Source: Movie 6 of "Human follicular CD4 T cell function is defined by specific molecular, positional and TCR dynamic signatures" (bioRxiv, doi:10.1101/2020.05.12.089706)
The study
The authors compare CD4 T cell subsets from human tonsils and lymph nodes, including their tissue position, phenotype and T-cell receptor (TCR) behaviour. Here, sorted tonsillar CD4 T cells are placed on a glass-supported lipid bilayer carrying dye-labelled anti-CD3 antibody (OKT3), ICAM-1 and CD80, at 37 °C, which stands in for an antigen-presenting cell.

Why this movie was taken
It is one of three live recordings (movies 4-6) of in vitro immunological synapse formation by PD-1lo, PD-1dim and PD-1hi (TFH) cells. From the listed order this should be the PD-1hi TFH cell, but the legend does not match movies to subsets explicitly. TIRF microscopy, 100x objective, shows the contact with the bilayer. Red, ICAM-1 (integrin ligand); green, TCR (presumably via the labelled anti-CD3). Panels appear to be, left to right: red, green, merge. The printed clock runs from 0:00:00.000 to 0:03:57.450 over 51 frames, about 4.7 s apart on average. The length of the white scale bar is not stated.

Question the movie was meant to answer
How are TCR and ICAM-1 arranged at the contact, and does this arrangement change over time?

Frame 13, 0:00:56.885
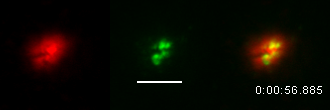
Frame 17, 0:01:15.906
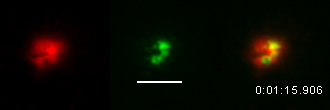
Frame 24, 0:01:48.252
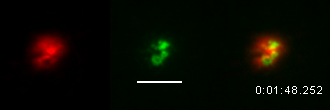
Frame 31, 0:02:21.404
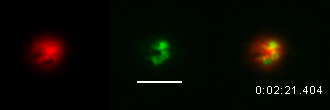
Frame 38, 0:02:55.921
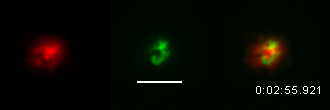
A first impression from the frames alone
The ICAM-1 hole tends to be open when the TCR cluster is looped or hooked and filled when it is clumped. Seen: the hole is open at 0:33-0:38, when the lower TCR group appears loosely looped. It partly refills at 0:48-0:52, when that group is a compact clump. It is open again from 1:06 as the cluster rounds up and becomes a shallow ring by 1:25, shallower at 2:26-2:46 with a thick irregular band, and deep at 2:56 with a thin smooth hook. Known: size exclusion by short TCR bonds predicts the deepest integrin loss where TCR is most packed. Inference: if the pairing is real, packed TCR is not the main cause. A dome, pit or protrusion of membrane, or an actin structure, may clear ICAM-1 and mould TCR around its rim. The looped shape at 0:38 is near the resolution limit, and the compact hook at the end fits the pairing less well.

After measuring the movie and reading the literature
Adhesion gap does not reliably follow receptor-cluster shape
In one T cell on an artificial membrane, a small gap in the adhesion molecule ICAM-1 deepens and shallows over four minutes; its depth is not reliably linked to whether the receptor cluster is looped or clumped, and fits somewhat better, though only as a slow trend, with how much receptor lies on that spot.

The tests that would settle the cause, a membrane dye, interference or variable-angle TIRF, and actin in the same cell, cannot be run on this movie. What can be tested is whether the ICAM-1 hole follows TCR shape or TCR amount, in one cell.

T cells on bilayers normally sort short TCR/anti-CD3 contacts from taller LFA-1/ICAM-1 contacts. The first reader saw an ICAM-1-poor spot that opens when the lower TCR cluster is looped and fills when it is clumped, and suggested a dome or actin structure.

The spot is real: deeper in frames 8-9, shallower in 11-13, deeper in 15-25, shallower in 26-36, deeper in 37-39. The swings are small and the red panel is saturated, clipped and fading.

The shape pairing is not reliable. Over six depth measures and two frame ranges, a loop index for the lower cluster is positively related to depth in 6 of 12 tests, and beyond 95% of time-shifts in 1 of 12. That one exception, blob depth in frames 8-38 (rho 0.41), favours the first reader. TCR is not lower at the hole's centre when averaged by epoch (7 of 7).

The amount of TCR on the spot does better: positive in 12 of 12 tests and beyond 95% of shifts in 8 of 12. But this is a slow trend. Frame-to-frame changes are nearly unrelated, lag is flat, and the innermost pixels are less predictive.

Pixel by pixel, the movie splits in two. From frame 25, ICAM-1 is low where TCR is high in 27 of 27 frames, beyond all rotated controls; the dark band follows the hook and ICAM-1 is brighter in its mouth. In frames 1-24, where most of the claimed opening and closing happens, TCR position predicts ICAM-1 no better than rotated TCR. The brightest TCR cluster lies over bright ICAM-1, and a slit nearly lacks TCR. The first reader is therefore right that TCR density is not everything, but a dome or actin cause is untested.

The same exclusion holds in movie 4 (49 of 50 frames lowest among rotations, including a dense, unlooped clump) and less strongly in movie 5 (37 of 51).

The paper uses the movie only to show that TFH clusters do not centralise. Fig. 5A shows similar gaps, uncommented; Figs 6 and 7 and Supp. Figs 6 and 7 do not plot this. Integrin around a TCR core is known as the microsynapse. Verdict: known segregation in one cell; shape rule unsupported.

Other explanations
1. Dome, pit, protrusion or actin structure clears ICAM-1 and moulds TCR round its rim (first reader). FOR: a round hole under a barely resolved TCR ring in frames 15-24, where an added loop-interior term is negative in 9-10 of 10 frames at every setting shown; LoG depth against lower-loop index +0.41 in frames 8-38; a slit nearly without TCR. AGAINST: 11 of 12 depth/shape tests are within chance; TCR is not lower at the hole centre; ICAM-1 is bright in the mouth of the later hook; outside frames 15-24 the interior term changes sign with channel offset and disc. The deciding test (membrane dye, interference or variable-angle TIRF, actin) cannot be run on this movie. About 15%.
2. Local TIRF height change dims ICAM-1. FOR: not excluded by intensity data. AGAINST: TCR at the same spot is bright. About 10%.
3. Display or processing artefact (saturation, black clipping, compression, misregistration). FOR: all present. AGAINST: the hole lasts many frames and from frame 25 the best channel offset is 1 px. Explains part of the depth noise. About 10%.
Separately, the apparent shape pairing itself is probably a chance match of a few episodes judged by eye (about 75%).

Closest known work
Nearest opened: PMC4923147 (passages read), review of the microsynapse: a TCR microcluster core ringed by LFA-1, paxillin and Pyk2, dependent on LFA1-ICAM1 and F-actin, transient; it also recalls segregation by molecular size. Same: integrin around rather than under TCR at micron scale, changing in minutes. Different: small round clusters, not a hook in a human TFH cell, and no shape comparison. What is left as new is only one more example, plus an unsupported shape rule.
PMC8343233 (passages read): TCR and LFA-1/ICAM-1 segregation in Jurkat synapses on bilayers; same sorting, different scale and question.
PMC3421155 (passages read): TCR/ICAM-1 synapses with myosin IIA knockdown; same assay, no such holes in the passages read.
PMC12936205 (passages read): actin waves move TCR clusters outward on anti-CD3/ICAM-1 bilayers; possible cause of remodelling, no ICAM-1 holes in the passages read.
PMC6748831 (passages read): TCR-bearing ectosomes; possible topography under TCR, untested here.
Not opened, search openings only: PMC8587899 (synapse topography), PMC4355629 (WASP-dependent actin foci).

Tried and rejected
A closing-based detector was rejected because it jumped to the upper-left slit; before rejection it gave ring-ratio correlations of -0.40 to -0.53 detrended and TCR-core correlations of +0.31 to +0.47, not used. The wide loop index sat in the mouth of the whole S-shaped pattern in many frames, so it was redone on the lower cluster alone; this weakened the evidence against the pairing (LoG +0.41). Opposed-ray depth is noisy because of the cell-edge gradient and gives the weakest TCR link (0.22 and 0.37, outside 95% of shifts in neither range). With the site moved to (61,47) the whole-movie TCR link is within chance (0.35, 11 of 46 shifts). Lag curve flat. TCR-plus-interior fit sensitive to offset and disc. Early-frame offset maps had no believable minimum. One scale-bar readout in a check errored and is unused.

